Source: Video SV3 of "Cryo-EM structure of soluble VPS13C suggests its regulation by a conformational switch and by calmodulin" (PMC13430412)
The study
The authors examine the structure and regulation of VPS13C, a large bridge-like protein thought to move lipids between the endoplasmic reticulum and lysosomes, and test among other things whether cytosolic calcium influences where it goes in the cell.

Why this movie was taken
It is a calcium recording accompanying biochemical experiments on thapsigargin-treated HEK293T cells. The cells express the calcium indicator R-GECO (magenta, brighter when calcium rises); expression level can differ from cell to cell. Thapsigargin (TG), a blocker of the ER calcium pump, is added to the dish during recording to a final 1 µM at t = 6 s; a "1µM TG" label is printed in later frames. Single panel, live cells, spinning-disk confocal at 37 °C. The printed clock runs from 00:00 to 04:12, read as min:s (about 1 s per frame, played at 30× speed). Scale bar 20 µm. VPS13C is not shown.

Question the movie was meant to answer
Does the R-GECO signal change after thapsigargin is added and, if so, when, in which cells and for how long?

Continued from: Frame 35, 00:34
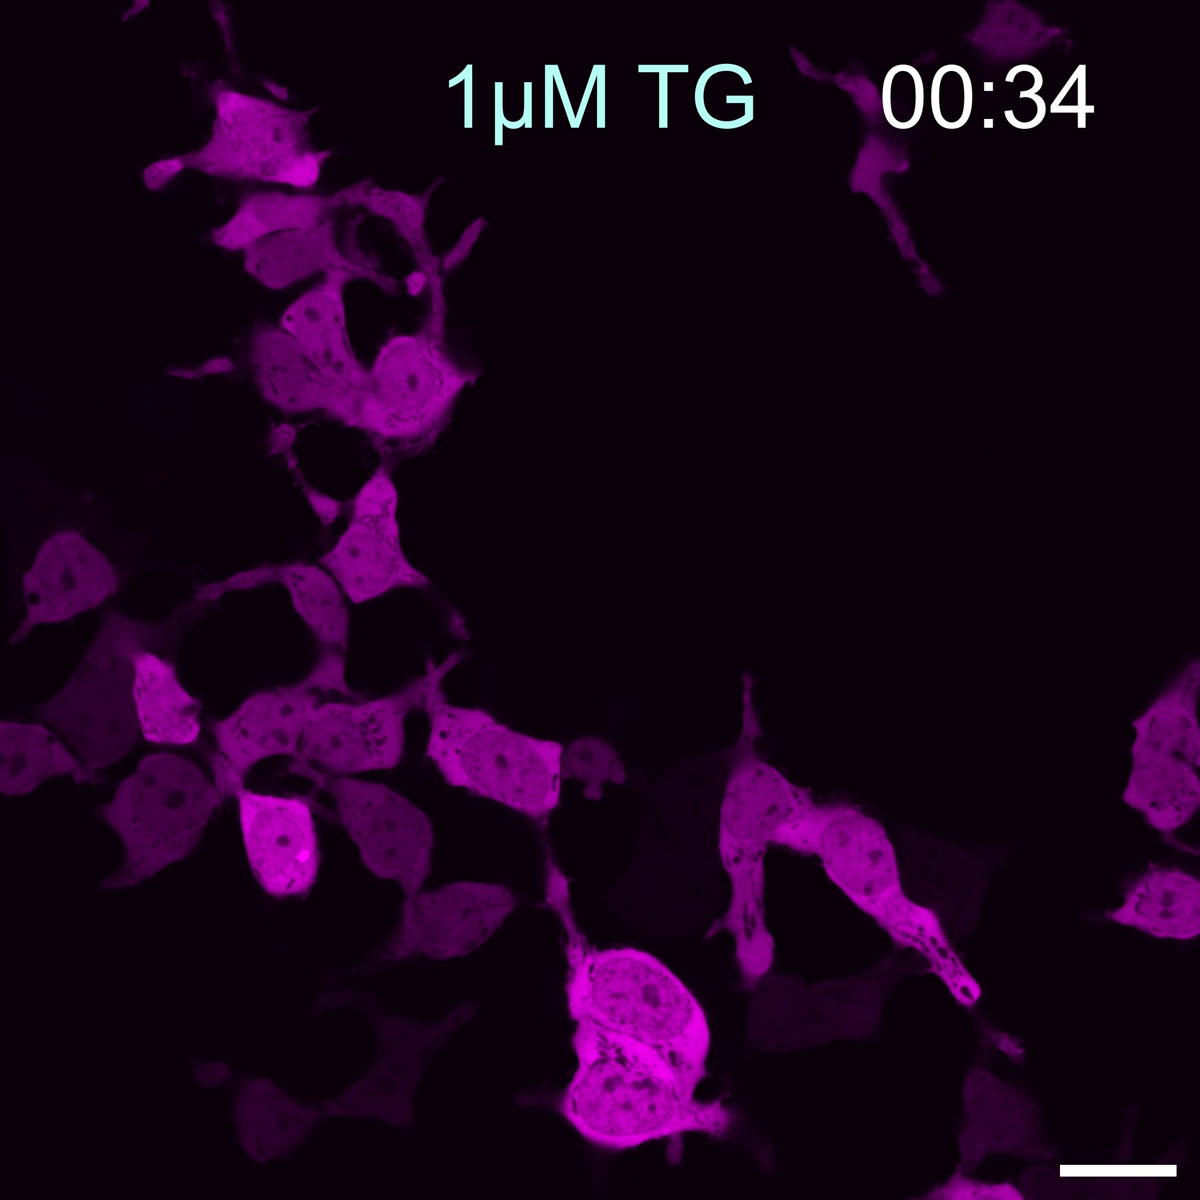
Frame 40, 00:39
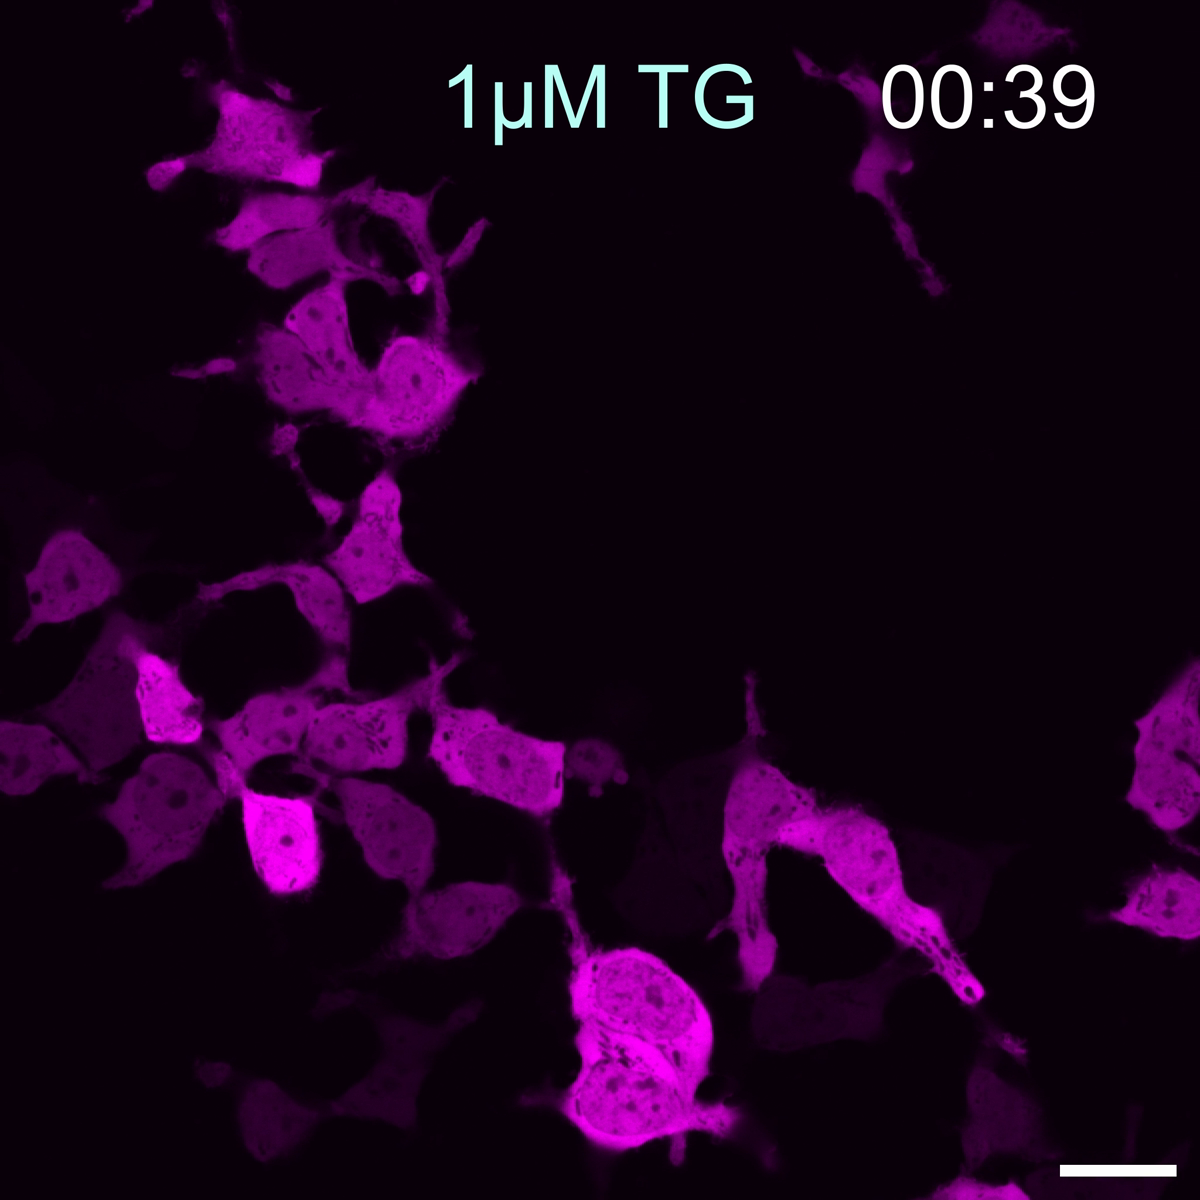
Calcium is still climbing in almost all cells, with the largest absolute gains in two of them, about half a minute after thapsigargin. In the cell with the compact spot, R-GECO rises second by second until parts of its body reach the display maximum, and the small cell up and to its left follows a similar course to about three and a half times its start. Their neighbours also rise: the cells of the lower cluster have about doubled, the dim cells beside the spot-bearing cell are at roughly three times their start, and the forked pair is still gaining. The rectangular cell and rounded pair are up by only about 40 to 50 percent.

The timing does not run outward from the two leaders, which argues against a wave passed between neighbours. They may have a faster leak or weaker export, and R-GECO's cooperative calcium binding could steepen the later part of the rise. Orai entry may be adding to it.

The compact spot disappears from view as the surrounding cytosol brightens to match it. The faint cell between the forked and rounded pairs has stopped rising, but no cell has clearly begun to recover.

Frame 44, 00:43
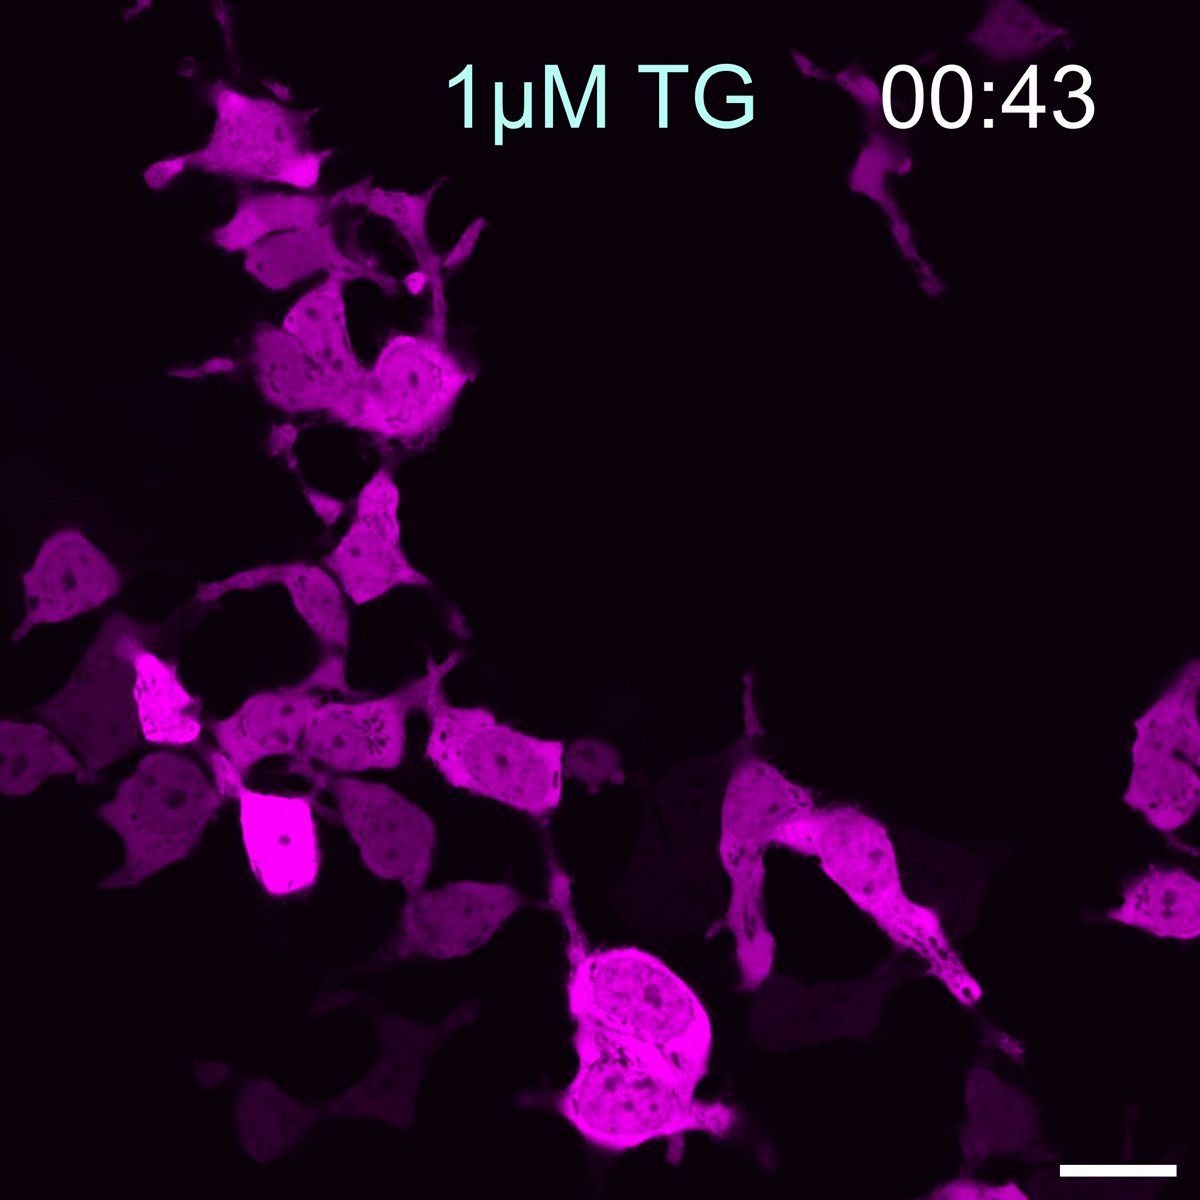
Calcium is rising across the field about 37 seconds after thapsigargin, so leak, perhaps already joined by Orai entry, exceeds what plasma-membrane pumps and other clearance can remove. In the cell that held the compact spot, R-GECO reaches the display maximum over much of its body from about 00:41, leaving mainly the nucleolus dark. Its later course is therefore hidden: an apparent plateau could be clipping rather than balanced fluxes. The small cell up and to its left follows, with a steadier climb.

The rest are close behind. The lower-cluster cells stand at about two and a half times their start, the right-hand cell of the upper cluster at more than twice, and the forked pair's right-hand member at about three times. The rectangular cell and rounded pair have gained 50 to 65 percent. In the forked pair's right-hand member the nucleus keeps much the same ratio to the cytoplasm as before the drug, about 0.9, so nuclear calcium keeps pace and the dimmer nucleus mostly reflects indicator distribution. The faintest cells have nearly stopped rising, while the polygonal isolated cell away from the clusters has hardly started, so timing remains cell-specific.

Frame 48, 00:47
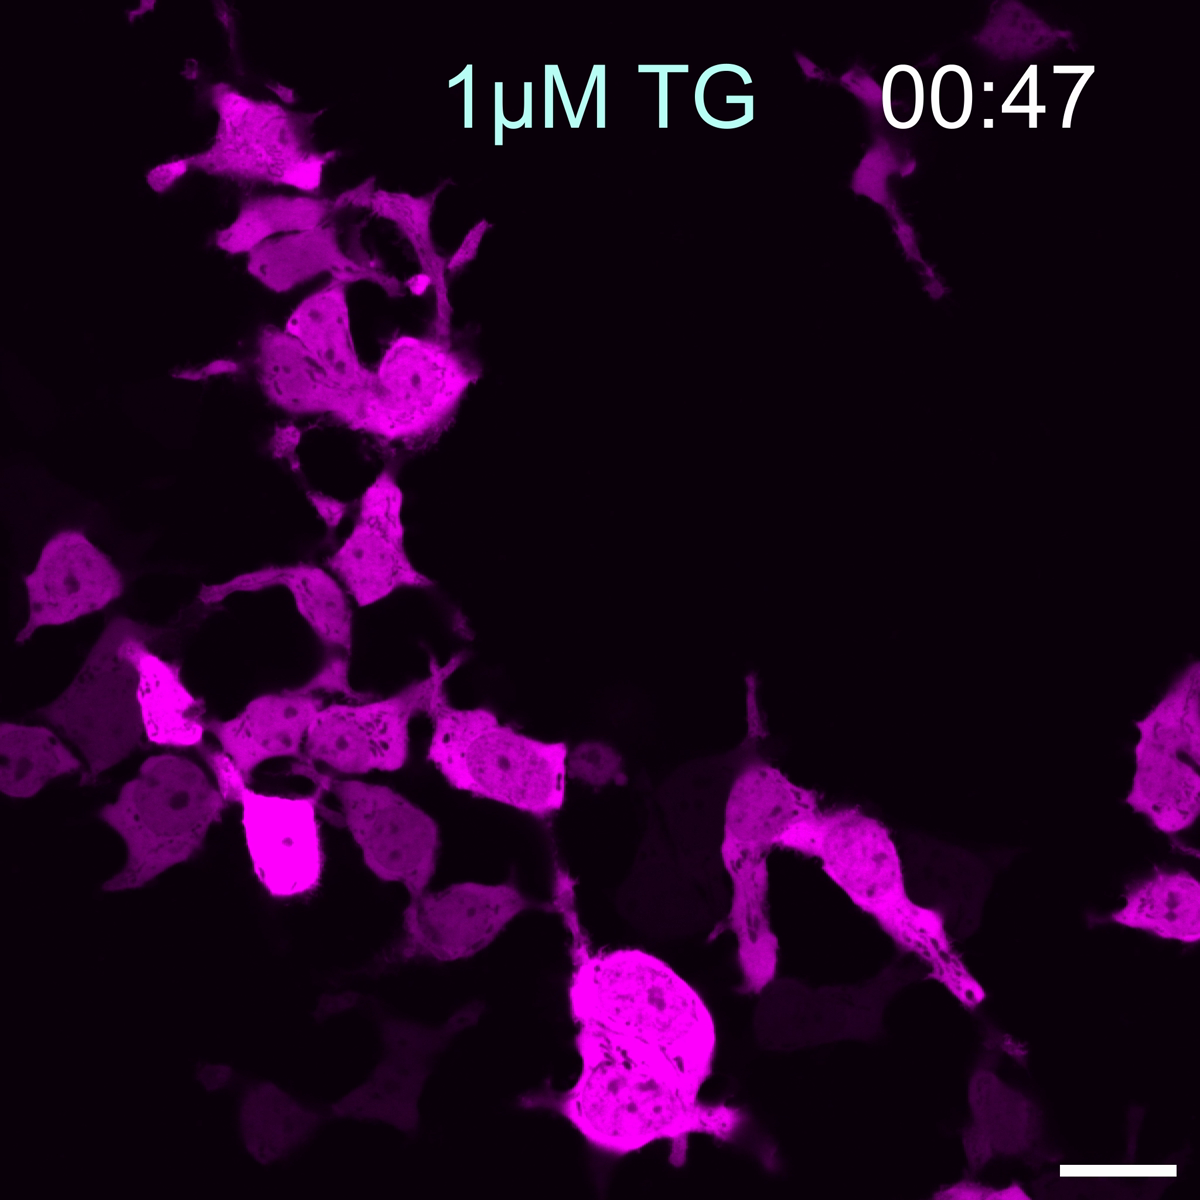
The calcium rise strengthens in most cells about 41 seconds after thapsigargin, while the earliest responder has already turned. The rounded pair shows the late steep phase best: R-GECO climbs in both cytoplasm and nuclei to roughly twice its start, and the nuclei stand out less as the cytoplasm nears the display maximum. That lost contrast is clipping and does not prove that the nuclei are catching up. The mid-bright cells of the lower cluster reach about three times their start, and the rectangular cell, the forked pair and the right-hand cell of the upper cluster also gain.

The faint cell between the forked and rounded pairs goes the other way, losing about a fifth of its increase after its early plateau, so clearance has overtaken supply there first. Opposite trends side by side argue against a field-wide focus or illumination shift. The polygonal isolated cell has still barely moved. Each cell thus reaches its steep phase and its peak at its own time, probably set by leak, clearance, any Orai entry and how much calcium its own indicator soaks up. The spot-bearing cell stays clipped and the small leader partly so.

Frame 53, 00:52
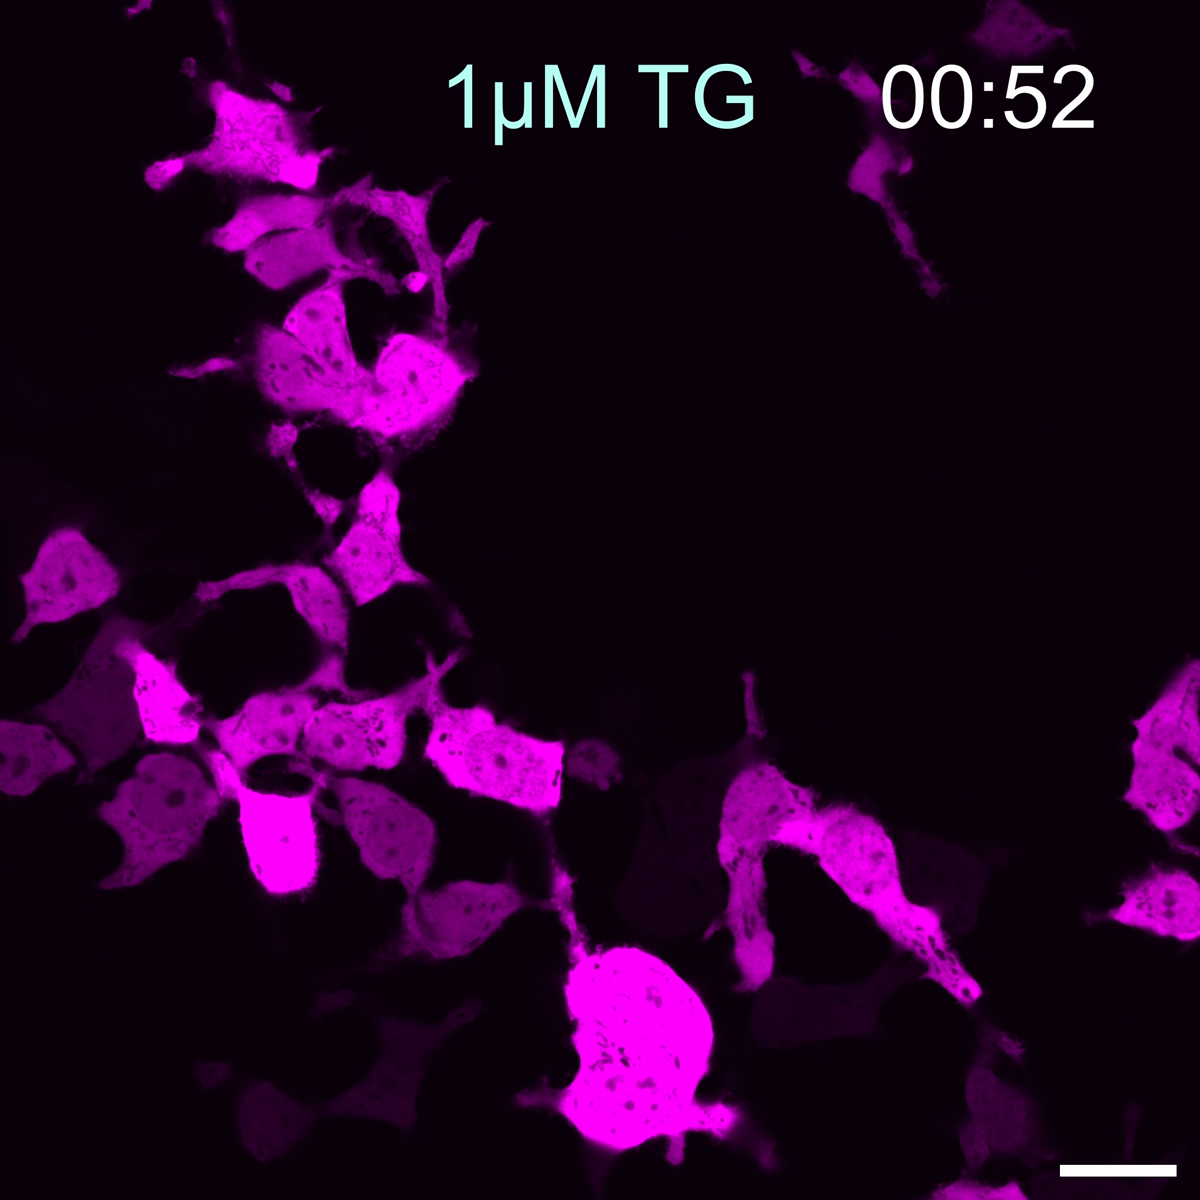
The calcium rise is still advancing in most cells about 46 seconds after thapsigargin, so leak, plus any Orai entry, continues to exceed clearance there. In the rounded pair, R-GECO climbs until the nuclei merge with the cytoplasm at the display maximum, leaving mainly nucleoli and small organelle profiles dark. Nuclear calcium is therefore clearly rising, but the pair's later course will be hidden by clipping, as in the spot-bearing cell.

The mid-bright cells of the lower cluster and the L-shaped cell beside them now stand at about three to three and a half times their start, and the dim cells flanking the spot-bearing cell at more than four times. The rectangular cell, topmost cell, triangular cell and right-hand cell of the upper cluster also brighten. The rectangular cell's nucleus stays dimmer than its cytoplasm even as both rise. Calcium usually crosses nuclear pores within a second or so, so a contrast lasting this long probably reflects indicator distribution.

The early responders are already different: the forked pair's right-hand member and the small leader are flattening, the faintest cells are at or past their peak, and the faint cell between the forked and rounded pairs remains below its own.

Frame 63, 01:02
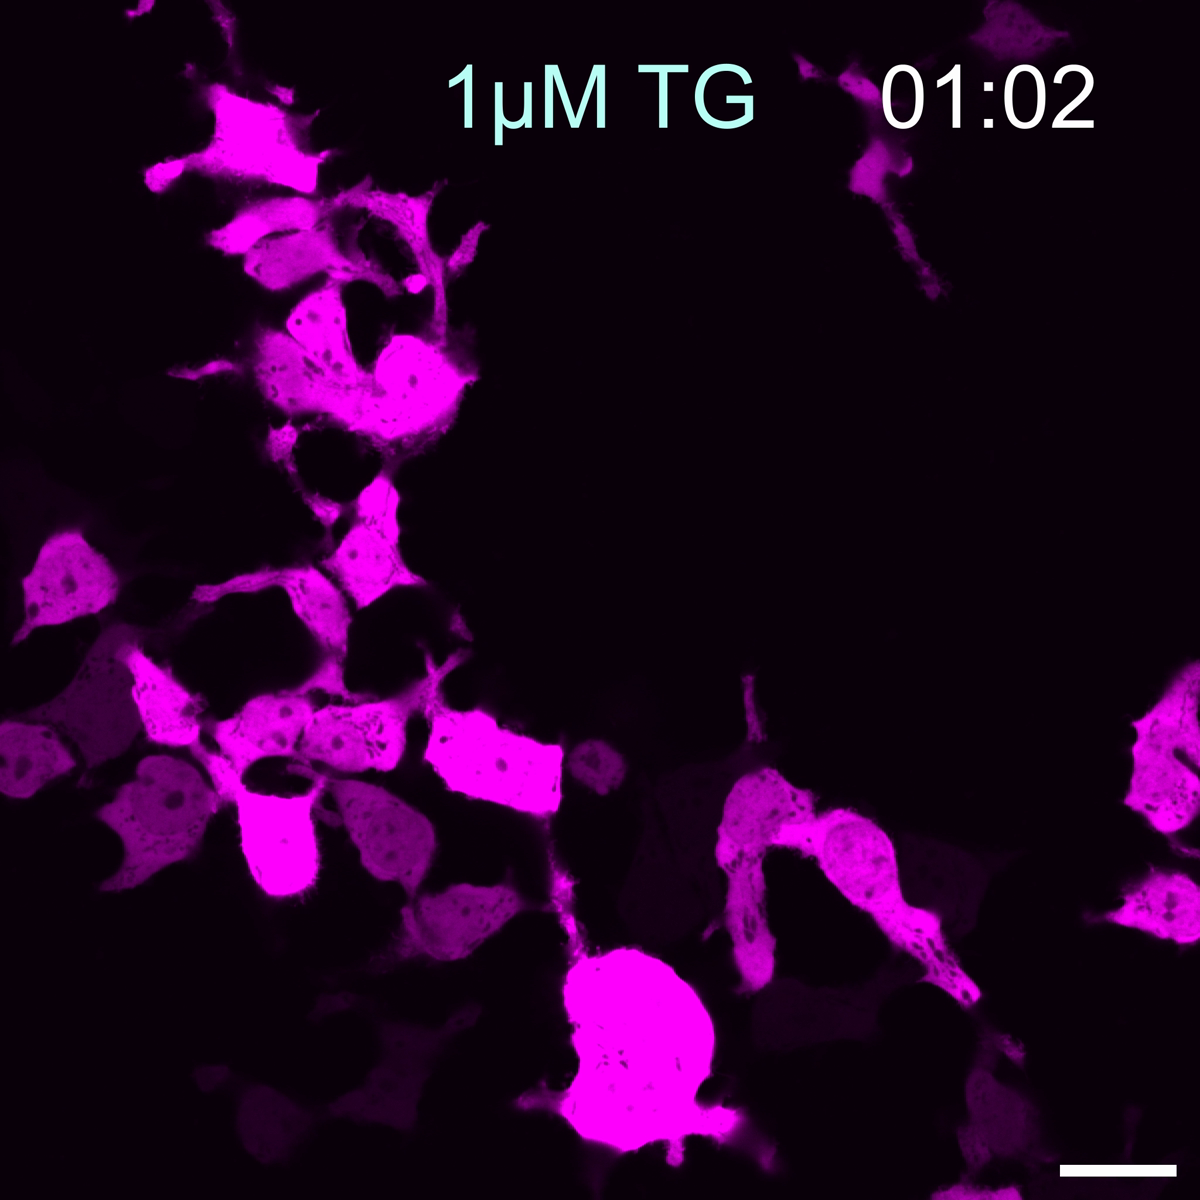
Calcium handling is now diverging between cells: the early responders have begun to recover while the brighter, later ones still climb, about 50 to 56 seconds after thapsigargin. In the small cell up and to the left of the spot-bearing cell, R-GECO fades from roughly 00:56, and internal texture reappears where the signal had been clipped. The faintest cells are also falling, the dim neighbours of the spot-bearing cell have just passed their peaks at four to five times their start, and the forked pair's right-hand member has just turned. Because SERCA is presumably blocked, these falls probably reflect plasma-membrane pumps, perhaps with mitochondrial uptake, overtaking a leak that is no longer growing. Any Orai entry is not sustaining the peak.

Other cells brighten meanwhile, so bleaching or a field-wide focus change is unlikely. The rectangular cell and the topmost cell climb steadily to the display maximum, as does the right-hand cell of the upper cluster, and the elongated isolated cell is still rising. The mid-bright cells of the lower cluster are near their maximum, at almost four times their start. In the rounded pair even most nucleoli are lost in the glare, consistent with a continuing rise. The spot-bearing cell stays clipped, so a decline there could be hidden.

